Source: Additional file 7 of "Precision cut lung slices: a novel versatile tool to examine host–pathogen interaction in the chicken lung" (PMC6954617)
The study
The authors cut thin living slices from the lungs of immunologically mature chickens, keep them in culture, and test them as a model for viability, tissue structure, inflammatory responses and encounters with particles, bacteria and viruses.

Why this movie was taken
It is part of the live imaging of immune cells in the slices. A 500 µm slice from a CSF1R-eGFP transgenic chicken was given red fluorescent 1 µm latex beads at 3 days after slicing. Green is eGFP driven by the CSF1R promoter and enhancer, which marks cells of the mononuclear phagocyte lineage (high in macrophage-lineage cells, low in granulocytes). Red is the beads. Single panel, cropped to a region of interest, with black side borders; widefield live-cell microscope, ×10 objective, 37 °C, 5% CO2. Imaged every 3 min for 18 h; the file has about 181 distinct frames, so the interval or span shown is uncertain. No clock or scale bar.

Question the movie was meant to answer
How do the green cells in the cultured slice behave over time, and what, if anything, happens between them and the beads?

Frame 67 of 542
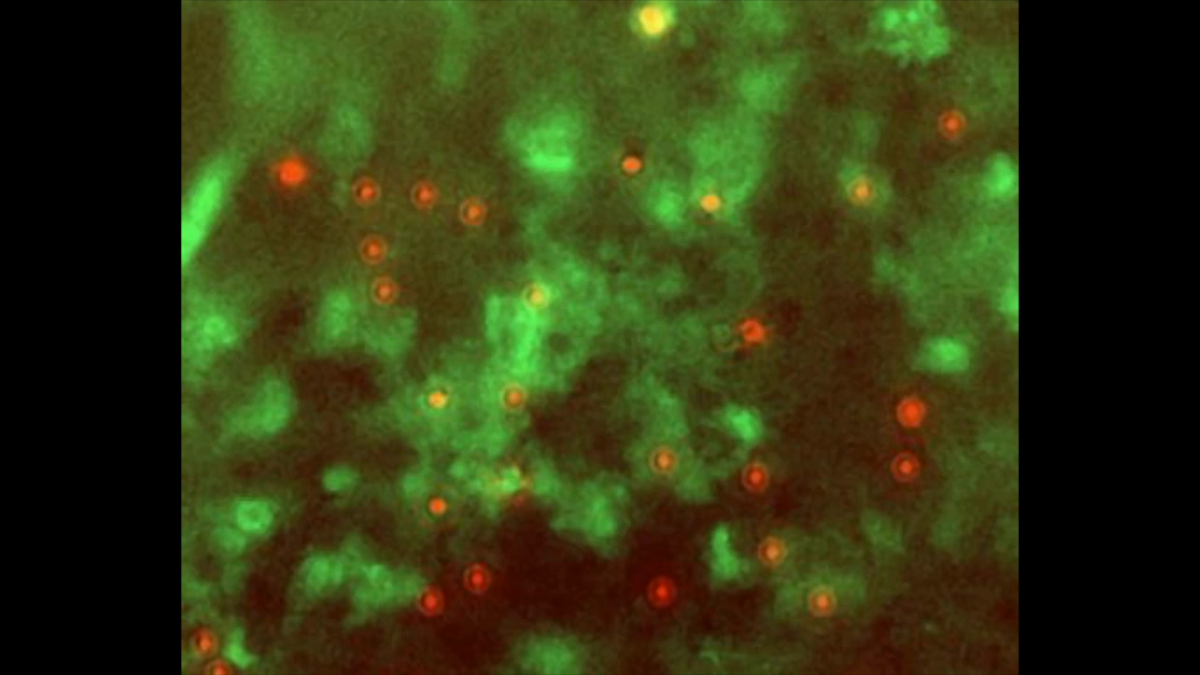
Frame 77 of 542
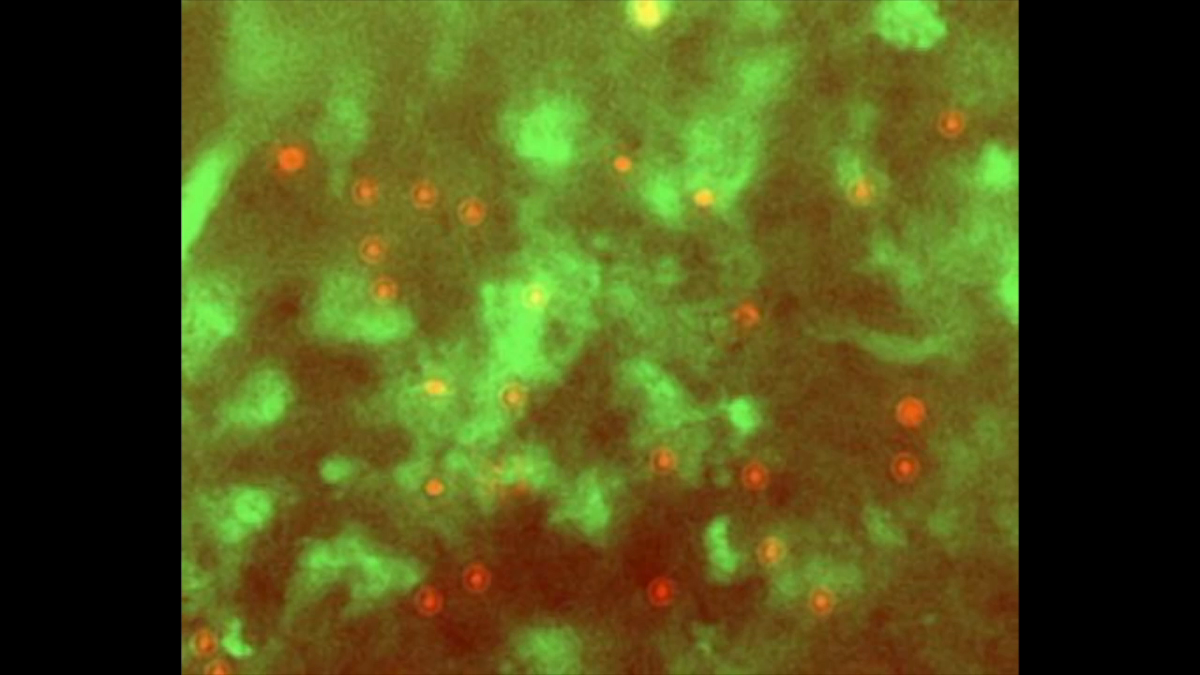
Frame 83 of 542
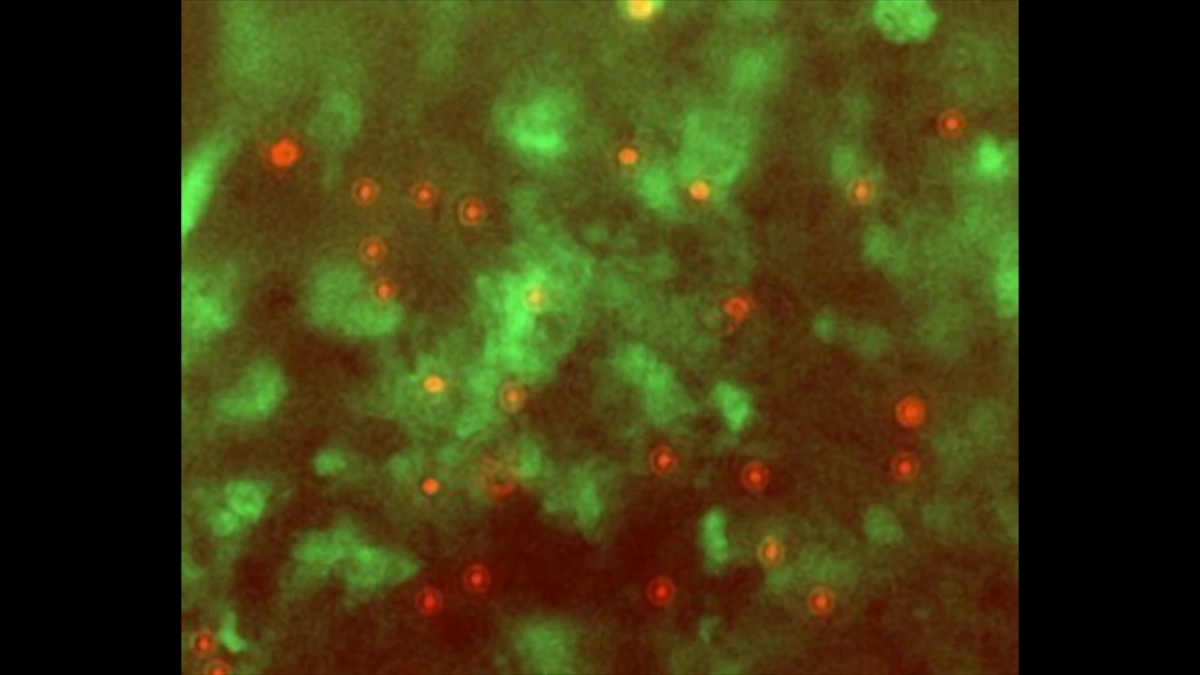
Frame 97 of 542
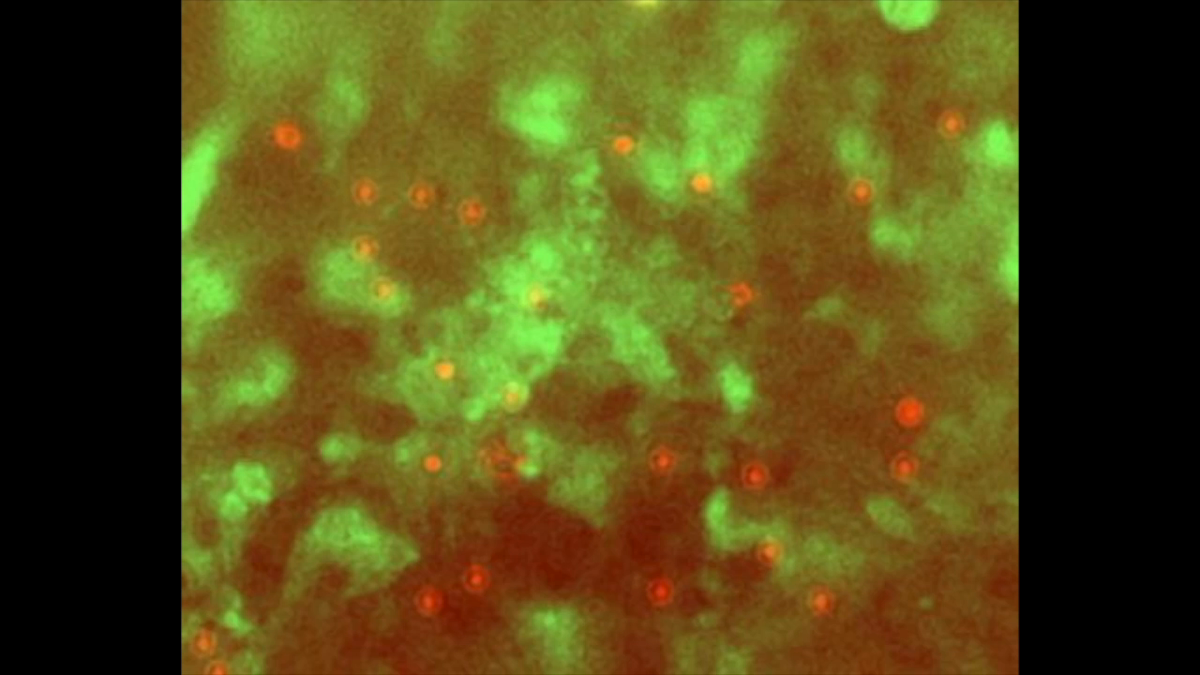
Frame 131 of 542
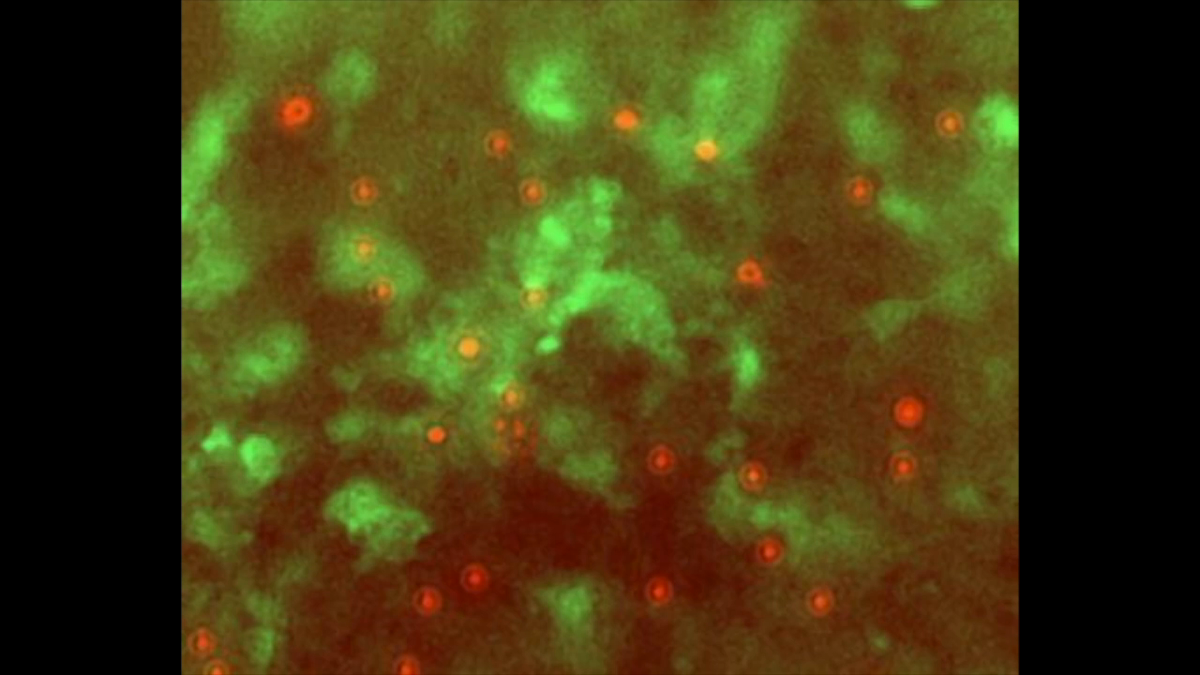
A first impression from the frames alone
Hours of docking before a capture that takes a few images. Seen: the bead reaches the cell's tapered lower end by about frame 67 and stays there, riding with the tissue, until about frame 247. Within roughly three images it is then drawn up into the cell against the creep, and the cell contracts into a compact body. The wait is about 60 images (about 3 h at 3 min per image, longer if the file spans 18 h). Known: opsonised beads are usually engulfed within minutes of binding. Inference: binding and engulfment are uncoupled here. The bead may be held by weak scavenger-type contact until the cell changes state, or it may only rest on nearby matrix until the cell's tip retracts over it. The notes describe the capture but not the delay.

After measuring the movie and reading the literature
Bead's long wait may be only overlap
One bead overlaps a blurred immune cell in the image for about 60 time points before it is suddenly pulled in, but without depth information, and because the bead drifts largely with the tissue and slides along the cell's outline, the movie cannot show that the cell was holding it.

The tests this claim most needs, depth and contact, cannot be run: there is no stack, no membrane marker and no inside/outside control. Everything rests on one bead and one capture.

What is seen is real. The file holds 181 distinct images. The bead passes from a smaller green body to the edge of the larger cell at frames 49-58 and overlaps green in 31 of 31 sampled images from 67 to 250, about 3 or 6 h depending on the uncertain interval. It then moves about 12 and 10 pixels in two successive images against the creep, without a stage jump, and the green body rounds up.

Whether the bead was held is another matter. A bead fixed to a cell should travel with it. This one slides 30-61 pixels along the blurred outline, at least about 23 after correcting a tracker that recovered 85% of an imposed drift, while its net spacing to a cell-free bead changes by only 9 and 11 pixels. That favours riding on tissue, but the spacing between the beads wanders by up to 31 pixels in between, so it is not decisive. Overlap alone is weak evidence: 24% of random points on the same path would overlap green as long.

Sharp green detail appears around the bead between frames 250 and 253, a 1.5-fold local step matched by none of 500 other places. This suggests that part of the cell changed depth at capture. Two measurements count against a simple depth separation. Bead and cell lose focus together during the wait, although a cell-free bead does too. And at 253 the bead is still blurred while the green is sharp. The cell reshapes into an arc and lobe at 229-244, so true contact may have begun only a few images before uptake.

Long adjacency without clear uptake is seen for one other bead here and one bead pair in Additional file 6; delayed capture repeats in none of the two movies opened. Around frame 400 the green fades and the bead remains, so stable internalisation is not shown.

The paper reports engulfment but, in the passages read, no delay; Figures 2, 4 and 7 show no beads. Minutes-long engulfment and prolonged contact without uptake are known, as are bound but uninternalised latex beads. I put overlap or resting on tissue at 50%, hours of real contact at 25%, and late contact with the new lobe at 18%. Confocal stacks would decide.

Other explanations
1. Real surface contact held for hours, with sliding on the surface, until the cell changes state (0.25). For: unbroken overlap, joint blurring, reshaping at 229-244 before capture; bound beads can remain uninternalised when actin is blocked. Against: sliding relative to the cell, smaller net drift from a cell-free bead, no depth evidence.
2. True contact begins only when the new lobe reaches the bead at ~238-241, about 4 images (12-24 min) before capture (0.18). For: arc and lobe visible beside the bead. Against: no depth data; could coexist with the best explanation.
3. Focus change or display scaling makes the capture (0.04). Against: flat field sharpness, static beads without a common change at 253, the bead moves ~22 px. Frame 253 does have odd contrast; the step survives without it (1.38).
4. Bead already inside throughout (0.03). Against: it slides along the cell's edge.

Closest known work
Nearest: PMC3305454 (opened), time-lapse of macrophages and C. albicans: mean contact-to-engulfment 6.7 min, 95% within 15 min; about 2% (hgc1) and 41% (efg1) of contacted mutants were not internalised even after prolonged contact. Same: timed contact to engulfment, and long contact without uptake. Differs: yeast, cultured cells. Left as new: at most one possible hours-long wait ending in uptake of a bead in chicken lung tissue, contact unproven.
PMC2527561 (opened): unopsonised latex beads, bound versus internalised distinguished; cytochalasin D blocks internalisation, not association. Differs: flat human cells, 20+20 min end point.
PMC7262594 (opened): Drosophila macrophages use lamellipodial or filopodial uptake. Differs: corpses, no hours-long wait in the passages read.
Not opened, abstracts only: PMC4197536 (chicken CSF1R reporter), PMC2920849 (Cryptococcus expulsion), PMC4669715 (tethering receptors).

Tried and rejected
Global focus or stage jump at 250-256: rejected. Focus nulls in checks failed (undefined values near the blank border); redone in a check. Static-bead check in a check missed the beads; replaced by a check. Static-bead half-widths mostly fall early (~11 to ~6.5 px by 175), so the glass-level beads and tissue beads do not change focus alike. Sharpness after ~305 is contaminated by the arrowhead. Red-aggregate tracking was too jittery. The coarse whole-pixel slide estimate (-36 px) was repeated with sub-pixel matching and a control (a check returned nothing). My earlier "nearly constant spacing" and "blurred throughout" were too strong and are withdrawn. Bead left behind at ~400: cell death, departure or egestion cannot be separated. No scale bar: distances in pixels.

